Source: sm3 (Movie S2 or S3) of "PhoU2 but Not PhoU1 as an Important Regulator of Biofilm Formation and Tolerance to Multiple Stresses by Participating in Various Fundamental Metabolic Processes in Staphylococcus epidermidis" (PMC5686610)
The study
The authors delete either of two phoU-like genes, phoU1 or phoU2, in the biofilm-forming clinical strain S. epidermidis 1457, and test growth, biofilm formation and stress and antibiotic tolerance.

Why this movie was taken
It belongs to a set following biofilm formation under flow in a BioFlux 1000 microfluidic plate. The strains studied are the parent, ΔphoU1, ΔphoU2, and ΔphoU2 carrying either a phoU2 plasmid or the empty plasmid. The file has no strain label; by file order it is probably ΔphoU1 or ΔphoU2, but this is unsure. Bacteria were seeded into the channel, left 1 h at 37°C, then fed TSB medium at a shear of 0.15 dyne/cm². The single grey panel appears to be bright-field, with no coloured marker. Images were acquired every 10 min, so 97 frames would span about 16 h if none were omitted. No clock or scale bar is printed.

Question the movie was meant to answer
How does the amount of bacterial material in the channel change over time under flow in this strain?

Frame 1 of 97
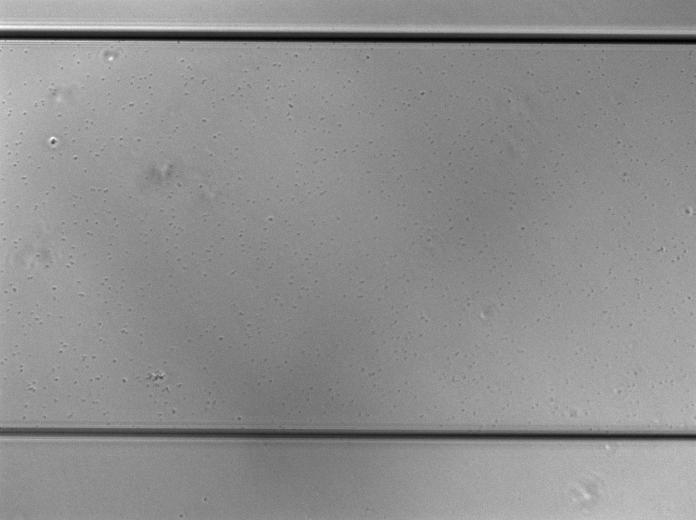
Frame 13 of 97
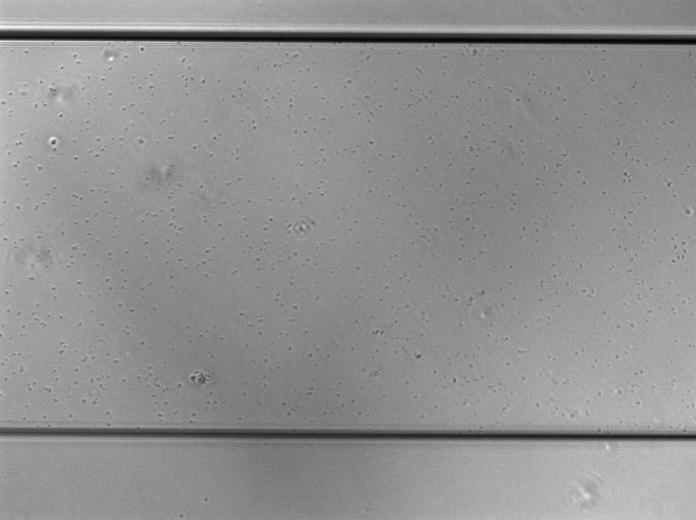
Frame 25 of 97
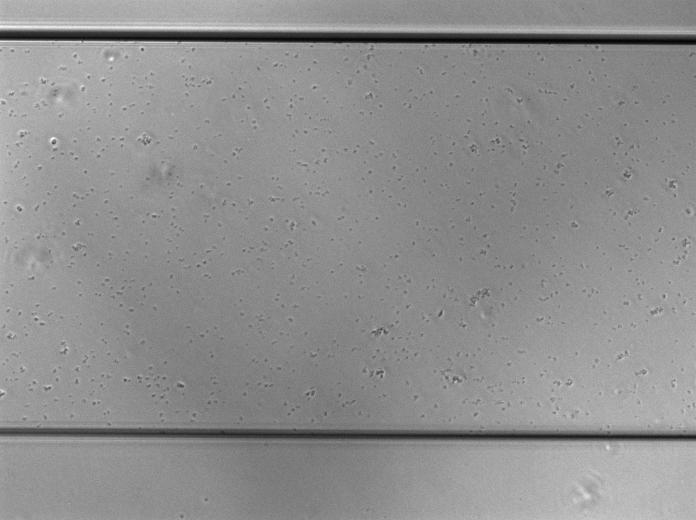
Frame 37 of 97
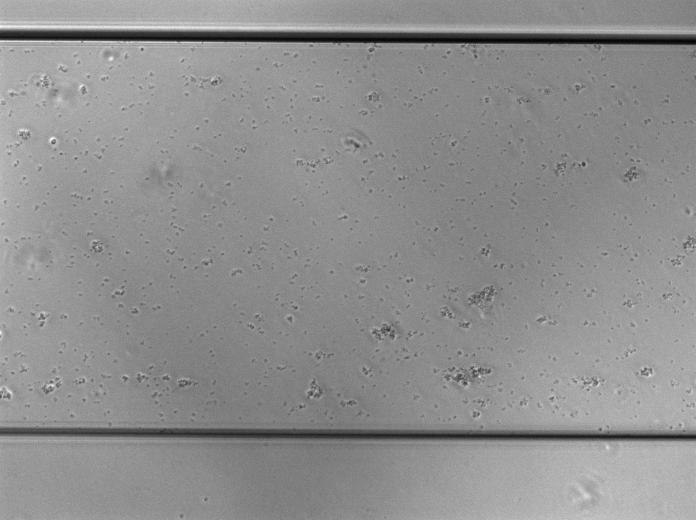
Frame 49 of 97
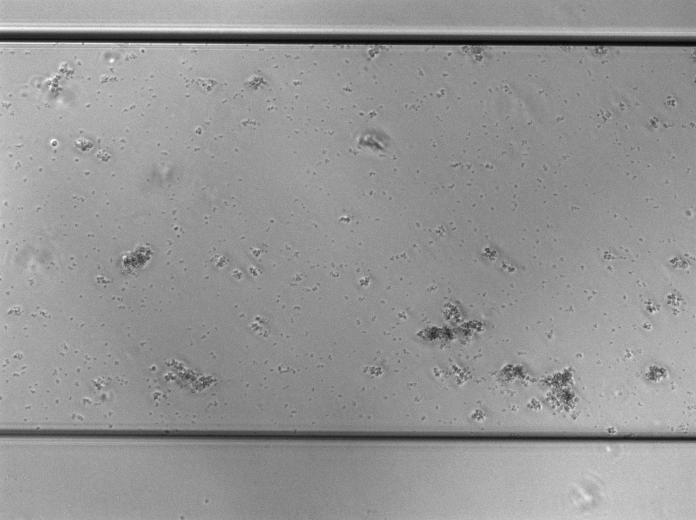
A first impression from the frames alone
Founders stay attached for over 15 h without building colonies, while a minority nearby grow. Most isolated cocci stay single or paired throughout, while microcolonies near them enlarge from about frame 19. The notes' position matching puts about 60% of the final isolated cocci where one sat in the first half hour, against about 5% by chance. Medium and shear are shared, so lag or poor medium alone does not explain it. The cells may be dormant, dead, or dividing and losing every daughter. Dividing founders become raised colonies that shear removes, so the floor may become enriched in non-growers. This bears on phoU because PhoU is linked to persister formation in other bacteria, so many non-growing cells in a possible phoU mutant would need explaining. The strain is unlabelled.

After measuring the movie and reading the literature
Some founder bacteria hold their place throughout
In one flow-channel movie 215 of 738 first-attached specks could be followed at the same spot through all 97 frames, and at least some gained and then lost material, which fits dividing and losing daughters better than lying dormant, though no single division could be resolved.

First, what could not be tested: single divisions, viability and strain. Cocci are a few pixels wide, frames are 10 min apart, there is no reporter, and there is one unlabelled movie per strain.

The claim was that most founders stay single or paired for the whole movie while a minority nearby build colonies, perhaps because many do not grow.

Persistence is real. Of 434 isolated spots in the last frame, 64% lie where a spot sat in frames 1-3, against 6.5% by chance. Followed forward, 215 of 738 founders (29%) last to frame 97; most are lost. The spots are far denser inside the channel than outside, though several of the steadiest are marks or debris.

Is this dormancy? I fixed each isolated survivor's early image and laid it on real background from the movie, so that arriving cells and passing clumps counted equally. Held twofold gains occurred in 45 of 77 survivors (58%) against 26% of controls, and 32 of the 45 returned near their starting size. Shape changed coherently over about an hour as a group. This fits division with loss of daughters. Several results are less kind: only 23-43% of survivors individually pass the shape test, survivors do not exceed control at fourfold, 21 of 77 never gained 1.5-fold, and founders have no excess neighbours by frame 37. Up to about 40% of isolated survivors could be inert, dirt included.

The idea that the floor becomes enriched is partly borne out. Founders lost after frame 24 reached fourfold more often (34% of 121) than survivors (12% of 77), although twofold was similar (62% vs 58%). Colony builders are lost; what remains are founders that do not accumulate. Whether they fail to divide or fail to keep daughters is open.

The other movies do not give a gene link. Isolated founders there gain area faster (78% and 85% at least doubled by frame 25, against 36%), but they hold their place equally well to that point (0.77 and 0.84 against 0.82). Afterwards the biofilm is swept away, and late spots are too unstable to score.

The source paper reports low attachment, slow growth and a weak biofilm for ΔphoU2, which fits sm3 as that mutant, and less antibiotic tolerance, which does not suggest more persisters. It does not follow founders. Its Fig 6 curve still rises at its end, whereas this field clears. Firmly held non-dividers beside dividers under flow are known in E. coli. This is a possible staphylococcal case, of modest interest; 1 min imaging of labelled strains would decide it.

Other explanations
1. Dormant or dead founders as the main cause: about 20%. For: 21 of 77 survivors never held 1.5x; no neighbour excess. Against: 67% of static controls stay below 1.5x, so at most about 40% of isolated survivors are inert (inference), dirt included.
2. Surface marks as the main cause: about 5%. Several of the quietest specks are plainly marks or round debris, but the spot density is about ten times higher inside the channel.
3. Replacement at sticky sites: about 12%. 96% occupancy and chance matching of about 4-6% argue against random refilling; exchange at preferred sites between frames is not excluded.
4. Rocking, rotation or local focus change of non-dividing pairs: about 13%. Frame-wide change was subtracted; cell-specific rocking was not.

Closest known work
Nearest: PMC11263347 (opened): attached E. coli under flow split into dividers and firmly adhering non-dividers, more with shear. Same: founders that hold place without colonising beside growing cells under flow. Left as new: a staphylococcal instance over 97 frames, and the hint (not proof) that some holders divide and shed.
PMC10731284 (opened): S. epidermidis 1 frame per min, cells detaching from biofilm; no founder fate in passages read.
PMC3458918 (opened): S. epidermidis 1457 flow chambers, dispersal and regrowth from residual cells over days.
PMC7326077 (opened): S. aureus phoU deletions lower persisters, and restates the same for S. epidermidis ΔphoU2.
PMC6615863 (abstract only): P. aeruginosa surface cells divide labour, some founding microcolonies.

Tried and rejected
Chained registration drifted (about 11 px in x); replaced by direct registration to frame 1. Counting neighbours within 10 px left only 31 and 14 isolated founders in sm1 and sm2; a 9 px rule gave 176 and 138. A static control on empty background made change look stronger (77% of survivors above its 95th percentile for contrast) and was replaced because it ignored arriving cells. Galleries suggest single-to-pair-to-single changes but are too coarse to count divisions. Outside-channel specks were too few and faint as a static control. An area measure over a larger box gave never above 2x in 19% of survivors and 27% of lost founders, but had no background control. My first draft said lost founders grew no more than retained ones; that holds at 2x, not at 4x.

